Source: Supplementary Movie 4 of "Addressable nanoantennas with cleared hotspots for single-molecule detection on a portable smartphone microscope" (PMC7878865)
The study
The authors build DNA origami nanoantennas (NACHOS) on glass. Each has two pillars that hold 100 nm silver nanoparticles, with a free gap (the hotspot) between them where a fluorescent dye or a DNA assay can be placed. They test how the antennas affect dye signal and whether a portable microscope with a cheap low-NA lens and a smartphone camera can be used to record it.

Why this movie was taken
It is a dye comparison. Other movies use Alexa Fluor 647; here each antenna is designed to carry one ATTO 647N dye in the hotspot. There are no cells and no target DNA assay. The single panel is a monochrome image of red fluorescence, excited with a 638 nm laser; brighter means more detected light. Antennas are fixed to the coverslip at low density. Optical resolution is about 1.2 µm. The paper gives 80 ms per frame for its related Alexa Fluor 647 movies; whether this file plays at that interval is unsure. No clock or scale bar.

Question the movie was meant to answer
What signal is seen from ATTO 647N antennas on this microscope, and how does each spot behave over time under illumination?

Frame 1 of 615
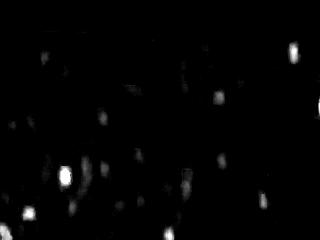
Each antenna is a DNA origami scaffold whose two pillars hold 100 nm silver nanoparticles on either side of a gap, where a single ATTO 647N is designed to sit. The 638 nm light drives plasmons in the silver, concentrating the field in that gap. The dye is excited more often, and the metal also speeds its emission, so one molecule can become bright enough for a low-NA lens and a phone camera. Under illumination, a lone dye should emit at a steady level, perhaps blink through dark states, then bleach irreversibly in one step. The movie tests whether ATTO 647N does this here; several dropping levels would instead suggest several dyes.

At the start, well-separated antennas are already emitting: a few are very bright, one apparently saturating the display, while more than a dozen are faint. This spread probably reflects differences in silver loading, gap geometry, dye orientation and local illumination, though clustered antennas could also make the brightest spots. The faint curved streak is probably several unresolved or out-of-focus emitters, since an antenna is far smaller than the 1.2 µm resolution. A single frame cannot prove single dyes or exclude luminescence from silver or impurities, and dyes already dark would go unseen.

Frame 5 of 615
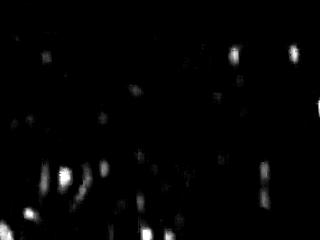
Many ATTO 647N antennas are already switching between bright and dark rather than holding a steady level. One at the upper right dims and recovers, while another at the lower right goes dark and returns, accompanied by a newly lit neighbour directly above it. New emitters appear at the upper right and bottom edge, and one near the top lights only briefly. Because neighbours change in opposite directions, fluctuating laser power cannot explain this.

Most antennas change strongly from each frame to the next, so the dyes probably switch about as fast as the frames or faster, and each level may average bright and dark periods. In oxygen-free buffer, single ATTO 647N dyes show dark periods of about 29 ms, attributed to the triplet state [PMC4729898]; longer-lived radical ions are another possibility, and the frames cannot tell them apart. Antennas that have faded, such as the one right of centre, may be blinking rather than bleached.

Within the curved streak, one segment flares and then weakens, supporting several unresolved emitters. The brightest lower-left spot persists, possibly because it holds several dyes or saturates the display and hides fluctuations.

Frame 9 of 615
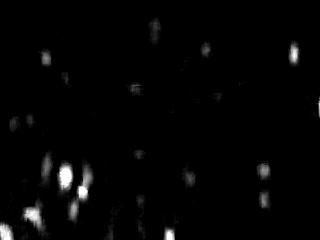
Blinking dominates over lasting loss of signal: individual ATTO 647N antennas go dark and some return within a frame or two. The far upper-right antenna almost vanishes, then regains its brightness. Its neighbour to the left and a bright one at the bottom edge shut off and stay dark so far, but this interval is too short to call them bleached. Others light up near the top and lower left.

The curved streak now separates into three segments, the middle one flaring independently, which strengthens the case for several neighbouring emitters. The upper member of the right-hand pair brightens and falls back without going dark. Such intermediate levels could come from blinking faster than the exposure or from more than one dye.

Strong excitation in the hotspot probably drives more frequent entry into dark states, although photoactivated silver clusters can also blink. Changes between neighbouring frames are often as large as the signal itself, so the true dwell times are not resolved.

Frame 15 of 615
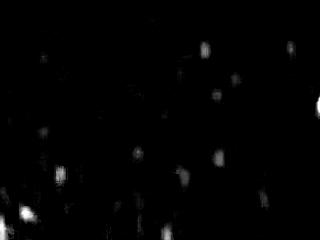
The ATTO 647N antennas keep blinking, but on balance the lower-left group loses signal. The brightest, previously saturated antenna there falls to a moderate level, so bright spots are not immune. The curved streak first loses its bright middle segment, then its emitters fade almost to nothing, while a neighbour to its right lights up and goes dark again. Dark-state entry or bleaching could explain these losses; only longer darkness would favour bleaching.

Elsewhere, an antenna just left of the far upper-right one bursts to high brightness and vanishes. It is probably the one that shut off earlier, which would make that silence a reversible dark state. Another emitter turns on left of the right-hand pair as the pair's upper member goes dark, so focus or laser changes alone cannot explain the pattern.

The upper-left and far upper-right antennas fade through intermediate levels, not one clean step. Unresolved fast blinking, several dyes or video compression could all produce this.

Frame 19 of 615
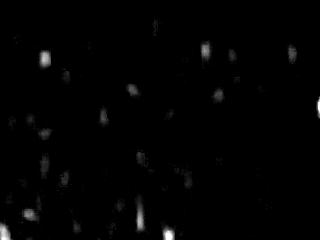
The ATTO 647N antennas are exchanging active emitters, with some recovering as others fall dark. The upper-left antenna, which had faded to a trace, climbs through a moderate level to become one of the brightest. Its earlier fade was therefore reversible and not permanent bleaching, assuming the same emitter is responsible. The elongated bottom-centre signal also strengthens, while emitters left of the top-centre antenna become visible.

Meanwhile, two antennas right of centre fade, one almost to background, and a bright lower-left antenna stays bright before dropping sharply. The far upper-right antenna flares and falls back. These opposing changes again fit independent dark-state switching better than a shared change in laser power or focus.

The gradual rises could reflect unresolved blinking faster than the exposure, several dyes, or video compression. Because the antenna at the right edge stays saturated, its dye could fluctuate without showing it. The newly dark antennas have not been silent long enough to separate bleaching from a long dark state.

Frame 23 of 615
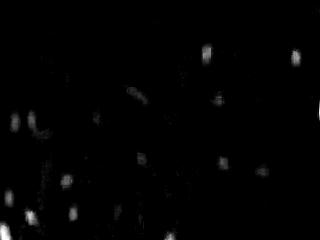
The ATTO 647N antennas keep trading places, and their recoveries continue to favour reversible dark states over bleaching. Right of centre, an antenna that had sunk to a trace comes back at once, then settles dimmer while its right-hand neighbour slowly brightens; it is probably one of the two I noted fading, so that loss was not permanent. The far upper-right antenna surges and stays fairly bright, and several antennas at the left and lower left rise from traces to moderate levels.

Others switch off: the upper-left antenna, which had just recovered, drops through a middle level to background, while the one below it flares only briefly. That antenna has now cycled from dim to bright to dark, so its present silence need not be final. The elongated bottom-centre signal also fades almost completely, perhaps because several emitters there went dark.

A slight shared drift moves antennas toward the bottom and right, so the edge antennas' apparent losses may partly reflect leaving view.

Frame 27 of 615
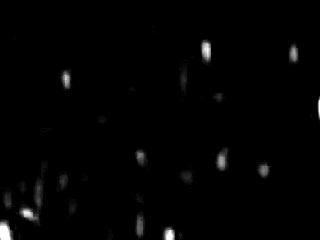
The top-centre ATTO 647N antenna now makes the clearest complete blink so far: it goes from bright to undetectable, then returns brighter than before. Recovery at full strength favours a reversible dark state over bleaching. The far upper-right antenna dims and recovers over the same frames. Of the two upper-left antennas, the lower one, which had flared only briefly, is bright again, so its silence was not final; the upper one stays dark throughout.

Several antennas dim together midway, which could hint at a shared dip in focus or excitation, but the right-of-centre pair brightens at that moment, so independent switching must contribute. Two antennas at the left and the elongated signal above centre fade and stay dark, too briefly to call bleached. An antenna near the bottom centre switches on and persists.

The shared drift I described has reversed, toward the top and left. It is therefore back-and-forth movement of the field, and part of the bottom-edge antenna's gain probably comes from moving back into view.

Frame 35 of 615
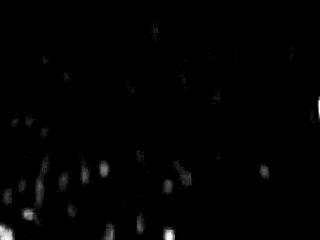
The ATTO 647N antennas in the upper half have nearly all gone dark, while several in the lower half light up. The top-centre antenna shuts off most clearly: it reaches its brightest level midway through the interval, is gone by the next frame and is still dark at the end. One abrupt drop fits a single emitting dye, but this antenna has recovered before, so a dark state remains as plausible as bleaching. The lower of the two upper-left antennas and the far upper-right one also collapse within a frame, the latter only partly recovering before fading again.

A regional change in focus or illumination could contribute, yet an antenna at the top edge brightened just as the top-centre one vanished, so independent switching is still needed. The right-hand member of the right-of-centre pair goes dark and returns as its partner fades out. The bottom-edge antenna almost disappears, then recovers strongly without a matching shift of the field, supporting real blinking there too.

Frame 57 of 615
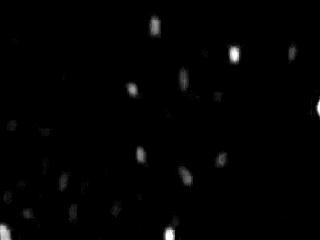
Several upper-half ATTO 647N antennas recover, so part of their collective darkness was reversible rather than bleaching. The antenna near the top edge flares, fades almost to nothing and returns. Toward the upper right, another lights moderately, goes silent for about a dozen frames, then comes back far brighter. The dye is probably leaving a long dark state each time, with unequal brightness reflecting partial emission within an exposure, or a second dye. The recovery is not general: the top-centre antenna and both upper-left ones end the interval dark, and the far upper-right one returns only weakly, so bleaching is possible for some.

The bottom-edge antenna dims more than once, almost vanishes once and returns at full strength each time. Such a near-complete loss fits one dominant emitter better than several independent dyes, though silver clusters remain possible.

Two antennas, one in the lower left and one at the lower right, switch off early and stay essentially dark, making them better bleaching candidates, though not proven. The lower-left group brightens as the upper antennas dim, then fades as they recover, so regional focus or illumination may contribute, but members of that group also flicker out of step.

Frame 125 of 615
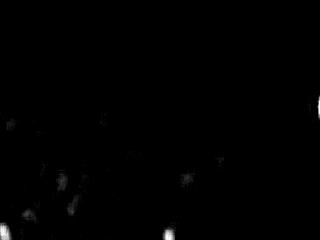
The ATTO 647N population now loses emitters faster than it recovers them, so photobleaching probably outpaces blinking. The far upper-right antenna and the one above centre are last clearly lit at the start of the interval, and the top-edge one soon after. The brightest upper-right antenna lasts longer: it switches fully on and off several times, then drops from bright to nothing near frame 75 and stays dark for the remaining 50 frames. A one-step loss after repeated full recoveries fits a single dominant dye that finally bleached, though a very long dark state remains possible. The centre antenna and several emitters at the left and bottom also fall silent by about frame 100, and the number of clearly lit spots drops from about ten to six.

Blinking continues among the rest. An antenna right of the top centre flares strongly around frame 107 and is then lost, and the right-of-centre antenna still jumps between bright and a trace within one frame. These staggered losses argue against a shared focus or laser failure.

Three edge antennas remain bright overall, with the bottom one fluctuating strongly. They may hold several dyes, a longer-lived dye or silver luminescence. Several lower-left emitters persist at lower brightness, perhaps because weaker excitation slows bleaching.

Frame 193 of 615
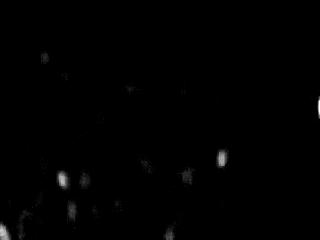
The ATTO 647N antennas have stopped losing signal overall, and the survivors emit in short bursts rather than sitting in one long dark state. Right of centre, an antenna that had fallen to a trace is bright for a few frames near 141 to 145, flashes at intervals after that, and ends the interval at one of its brightest levels. Its partner to the lower left is lit in most frames but at a level that changes each time. Such bursts fit one dye entering and leaving dark states of very unequal length, although silver luminescence can also blink.

The bottom-edge antenna swings from almost nothing to near full brightness and back within a couple of frames, while the nearby corner antenna stays bright. A loss that complete suggests one dominant emitter, and the lack of any matching change next to it rules out focus or laser power.

In the lower left, the side-by-side antennas tend to rise and fall together, with the right one fainter. They may share a local influence such as focus or video encoding, since separate dyes should not be linked. The upper of the two upper-left antennas re-emits weakly at the end, whereas the formerly bright upper-right antennas stay dark throughout, which strengthens the case for bleaching there.

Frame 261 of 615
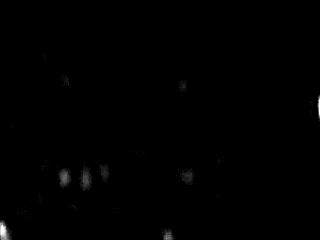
The surviving ATTO 647N antennas keep emitting in short bursts without a clear further net loss, and one in the upper half comes back after a very long silence. The lower of the two upper-left antennas, without clear emission for about 75 frames, flashes repeatedly from about frame 197 and reaches roughly two thirds of its earlier peak. Its dye was therefore not bleached, and had probably been held in a long-lived dark state, if the same emitter is responsible.

The right-of-centre antenna fires in bursts lasting from one to about nine frames, separated by dark gaps of a few frames to about ten, while its partner flickers in almost every frame. Repeated on and off levels fit one dye moving in and out of dark states, although silver luminescence can also blink.

In the lower left, the left member of the side-by-side pair is lit in nearly every frame and the right one flickers around a lower level, often rising and falling with it. At the end both emit alongside a third to their right. The antenna just below flares in single frames. The formerly bright upper-right antennas do not recover, still consistent with bleaching, and the right-edge antenna stays saturated.

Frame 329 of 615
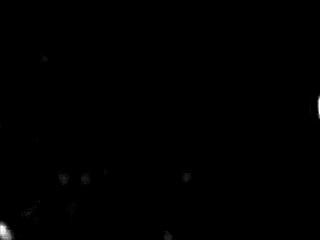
The surviving ATTO 647N antennas keep emitting in bursts, and the right-of-centre pair shows one dye's emission ending. Its left member flares, then falls almost to background, while the right member, after isolated flashes, stays lit from about frame 295 to 311. It goes dark for a few frames, returns briefly at about 319 to 321, and is then undetectable to the end of the interval. The abrupt end fits one dominant dye, but this antenna has recovered from gaps as long before, so bleaching is not yet shown.

The lower upper-left antenna, which had been flashing, also shows no further clear burst. The formerly bright upper-right antennas remain silent, further supporting bleaching there.

In the lower left, the left member of the side-by-side pair is lit in nearly every frame, and its right neighbour still flickers with it. The antenna just below flares strongly near frame 305 alongside another directly beneath it, then both fade, either by coincidence or because of unresolved neighbours. An emitter below centre lights for only a few frames. The bottom-edge antenna almost vanishes around frame 309 and again at the end, with recovery between, so its dimness is blinking and not lasting loss.

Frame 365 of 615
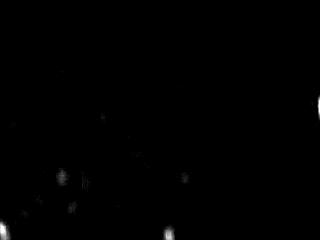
The surviving ATTO 647N antennas go on flickering, each changing strongly between one frame and the next, so the dimness of the last note was not a wave of bleaching. The left member of the lower-left pair is the most persistent, lit in every frame but at levels that vary several-fold. Its right neighbour is mostly a trace, with a brief flare shortly before the end. The antenna below the pair appears for a frame or two at a time.

Midway, the right-of-centre antenna, the pair's right member and the antenna below all drop to nothing in the same frame, yet the pair's left member stays lit and the bottom-edge and corner antennas stay bright. Flickering this frequent will sometimes align by chance, so no shared cause is needed. An emitter left of centre is bright, gone and bright again over three successive sampled frames, and the centre antenna flashes once. These are probably reversible dark states, although blinking silver clusters could look similar.

The right-of-centre antenna's former right neighbour stays dark in every frame, as do the once-bright upper-right antennas, so bleaching becomes more likely for them. The right-edge antenna remains saturated, which could hide any blinking.

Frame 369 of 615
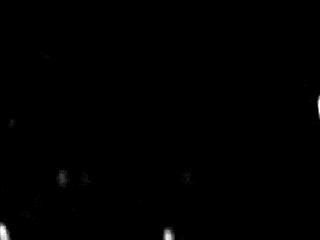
Several visible ATTO 647N antennas are dark in the same frame, then recover unequally. Midway, the lower-left pair, the antenna below it and the right-of-centre antenna fall to traces or disappear, and the bright bottom-edge and lower-left corner antennas weaken by roughly a third. The right-edge antenna is unchanged, though its saturation could hide a small dip. A brief change in focus, excitation or video encoding is possible. However, these antennas each go dark so often that independent blinking would sometimes line up by chance, so one frame cannot establish a shared cause.

In the next frame, the left member of the pair regains most of its brightness and the two edge antennas recover fully, but the right-of-centre antenna returns only weakly. The antenna below the pair and the emitter left of centre stay dark, while one near the left edge becomes slightly brighter. These unequal recoveries suggest local dark-state switching, but the silence is too short to infer bleaching.

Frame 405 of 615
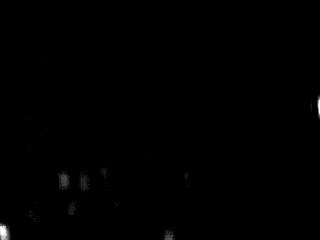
The surviving ATTO 647N antennas go on blinking, and two that were dark at the end of the last note now re-emit, so their silence was a reversible dark state and not bleaching. The antenna below the lower-left pair returns faintly, then flickers more strongly as the pair's left member sinks to a low level for about twenty frames. That left member then recovers in the last frame, when it, its right neighbour and the third emitter are all lit. Opposite changes this close together cannot come from focus or excitation alone.

The emitter left of centre shows a burst lasting only a few frames, followed by a weaker flash as another near the left edge lights. Such bursts, close to the frame spacing, suggest that many dark and bright periods are too short to be measured here.

The bottom-edge antenna stays bright, then drops to a dim level over the last few frames. The right-edge and corner antennas do not move, so the field has not drifted, and local dye or silver switching is the likelier cause. The formerly bright upper-right antennas and the right-hand neighbour of the right-of-centre antenna remain dark, still consistent with bleaching.

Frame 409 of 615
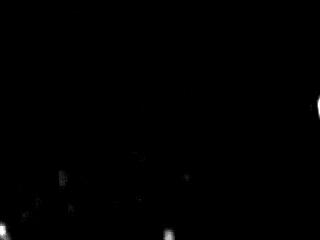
The lower-left ATTO 647N antennas lose their signal in the same frame, then recover unequally. The side-by-side pair, the third emitter and the antenna below them all fall to traces midway. In the next frame, the pair's left member regains part of its brightness and the antenna below returns faintly, while the pair's right member and the third emitter stay essentially dark. Those two dyes are probably in dark states, though the silence is too short to judge bleaching. A shared cause is possible, but several strongly flickering antennas will sometimes be dark together by chance.

The bottom-edge antenna brightens through the dip, arguing against a field-wide drop in laser power. The right-edge and corner antennas hold their positions, so this gain is not movement back into view but probably its own switching. An emitter left of centre appears only briefly at the low point, and the right-of-centre antenna fades and returns faintly, both consistent with local switching.

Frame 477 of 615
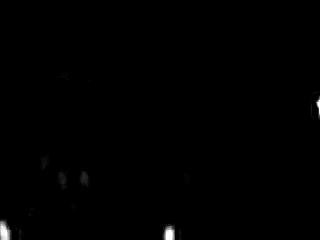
The surviving ATTO 647N antennas keep emitting in short bursts, and the right member of the lower-left pair shows that its darkness in my last note was reversible. It flashes weakly several times and ends brighter than its left neighbour. The left member is lit in most frames, though sometimes only as a trace. That fits dyes repeatedly re-entering dark states, though silver blinking could look similar.

The bottom-edge antenna almost disappears twice and is back in the next sampled frame each time, while the nearby corner antenna stays bright, so local switching explains it better than drift or failing laser power. Such a deep loss again suggests one dominant emitter.

The emitter left of centre bursts several times, once more brightly than at any earlier point. Its dye clearly survives, and its long quiet stretches are dark states. The upper of the two upper-left antennas also flashes occasionally, and another above centre appears for only a few frames, so some dyes in the mostly silent upper half remain unbleached. The formerly bright upper-right antennas and the right-hand neighbour of the right-of-centre antenna still do not return. A weak emitter also lights above and left of the pair at the end.

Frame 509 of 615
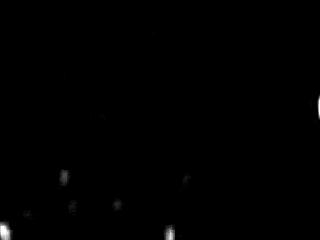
The surviving ATTO 647N antennas still cycle through reversible dark states, and no clear further bleaching shows. The right-of-centre antenna flashes moderately near the start and then stays weak. The lower-left pair and the antenna below it flicker around low levels and are sometimes dark together, as in frame 489, but frequent independent blinking would produce such coincidences.

The pair's left member ends at its brightest level here, jumping up from a trace within one sampled frame, while its right member stays weak and ends undetectable. The third emitter, dark at the end of the earlier joint low, relights briefly near frame 505, so that silence was not bleaching. As it goes dark again, the antenna below the pair brightens, and another emitter then lights to the right of that antenna.

The bottom-edge antenna does not fade gradually but swings: it is dim in several single frames, then reaches one of its highest levels in the next. The corner one stays bright, so this is local, and could reflect unresolved blinking or several dyes. The formerly bright upper-right antennas remain silent, still consistent with bleaching.

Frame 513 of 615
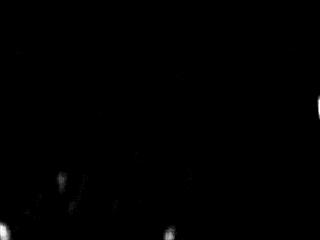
The lower-left ATTO 647N antennas are again dark in the same frame and recover unequally. The pair's left member, the antenna below it and the emitter to that antenna's right all fall to traces, then only the left member regains moderate brightness, in the next frame. The antenna below returns weakly, while the emitter to its right stays nearly dark, probably in a dark state, though this silence is too short to suggest bleaching. With so few, strongly flickering survivors, occasional coincidences like this are expected and need no shared cause.

The bottom-edge antenna brightens during the dip and dims as the others recover, with the corner antenna bright throughout, so a field-wide laser drop is unlikely. The corner and right-edge antennas hold their positions, so the bottom-edge one is not simply leaving view. Its own bright area shifts slightly as it dims, which may mean that more than one unresolved emitter contributes. The right-of-centre antenna keeps fading to almost nothing, consistent with its own switching.

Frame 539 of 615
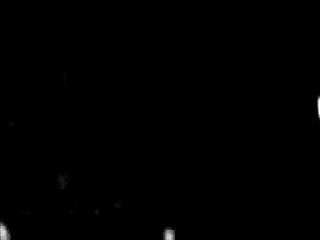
The lower-left ATTO 647N antennas are weak for much of this interval, with short bursts showing that some dyes still escape their dark states. The pair's left member and the antenna below it both flare at the start, then the left member drops to a trace, flashes again midway and ends faint. Its right member flickers weakly several times. The antenna below the pair is visible in most frames at changing levels, so it is not fading out. Midway, a cluster of weak emitters becomes visible together, including the one to the right of the antenna below the pair, so its recent near-silence was not bleaching.

An emitter left of centre, until then barely detectable, flashes to moderate brightness in a single sampled frame as the antenna below the pair strengthens and the pair's right member fades. By the next sampled frame it is dark, with only weak returns later. Such a burst, no longer than the frame spacing, points to local switching.

Dimness alone does not show bleaching, since several of these antennas have recovered before. The formerly bright upper-right antennas and the right-hand neighbour of the right-of-centre antenna remain dark, and the right-edge antenna stays saturated.

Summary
Each nanoantenna is a DNA origami scaffold holding silver nanoparticles around a gap designed for one ATTO 647N. The silver concentrates 638 nm excitation in the gap and speeds emission, which should let a low-NA lens detect the dye. At frame 1 more than a dozen antennas emitted, with widely unequal brightness. From the first frames nearly all of them fluctuated strongly: during the first 120 frames a typical antenna changed by about its own mean brightness between sampled frames, two apart. The total signal halved by about frame 33. The top-centre antenna went dark for good after frame 31, the brightest upper-right one after frame 75, and several other upper-half ones by then. The survivors, mostly in the lower left, flickered in short bursts on slowly falling average levels. One right of centre emitted last at frame 321 and stayed dark to the end. At frame 615 three edge antennas and a few flickering traces remained. At 80 ms per frame, which is unconfirmed, frame 125 would be about 10 s and frame 615 about 49 s. Every second frame was examined.

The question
The movie answers this partly. ATTO 647N antennas give discrete, detectable spots that blink repeatedly, largely independently, and then become fewer. In the survivors one level hardly predicts the level two frames later, so much of the switching is at or below the frame spacing. Dark periods of about 29 ms are reported for ATTO 647N in oxygen-free buffer [PMC4729898]. Joint dark frames, as at 367, 407 and 511, are no commoner than independent flicker would give, so they are not evidence of shared dips. Abrupt losses followed by hundreds of dark frames (after 31, 75 and 321) strongly suggest single-dye bleaching but cannot prove it. The paper's three Alexa Fluor 647 antenna movies look different: spots there change by only about 15% between sampled frames, and the total halves at about frames 80 to 120. ATTO 647N is thus the less steady emitter in these recordings, but laser dose, buffer and camera settings may differ. Saturation, compression and uncertain timing prevent reliable dwell times. Without antenna-free data the movie does not show enhancement.

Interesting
1. Some dark periods are very long and still end: the lower of two upper-left antennas showed no clear emission for about 75 frames, then flashed from about frame 197 to 259. ATTO 647N may enter long-lived radical states, but silver clusters can also blink. I am fairly sure of the recovery and unsure of the mechanism. Vary oxygen, reductant and oxidant, and laser power, and compare antennas without dye.

2. The edge antennas outlast the rest but behave differently. The right-edge one stayed near or at saturation and never blinked visibly, the corner one stayed bright, and the bottom-edge one swung between almost dark and full brightness. The first two may carry several dyes, cluster, or emit from silver; the third may be dominated by one durable emitter. The persistence is clear; the causes are guesses. Reduce exposure, count bleaching steps, measure spectrum and lifetime, and correlate with electron microscopy.

3. Most upper-half antennas fell silent before many lower-left ones, with the upper-left pair as an exception. Stronger excitation there could speed bleaching, though focus or chance could contribute. I am moderately sure of the pattern, from one small field. Map the laser profile, rotate or move the sample, and compare survival with local dose.

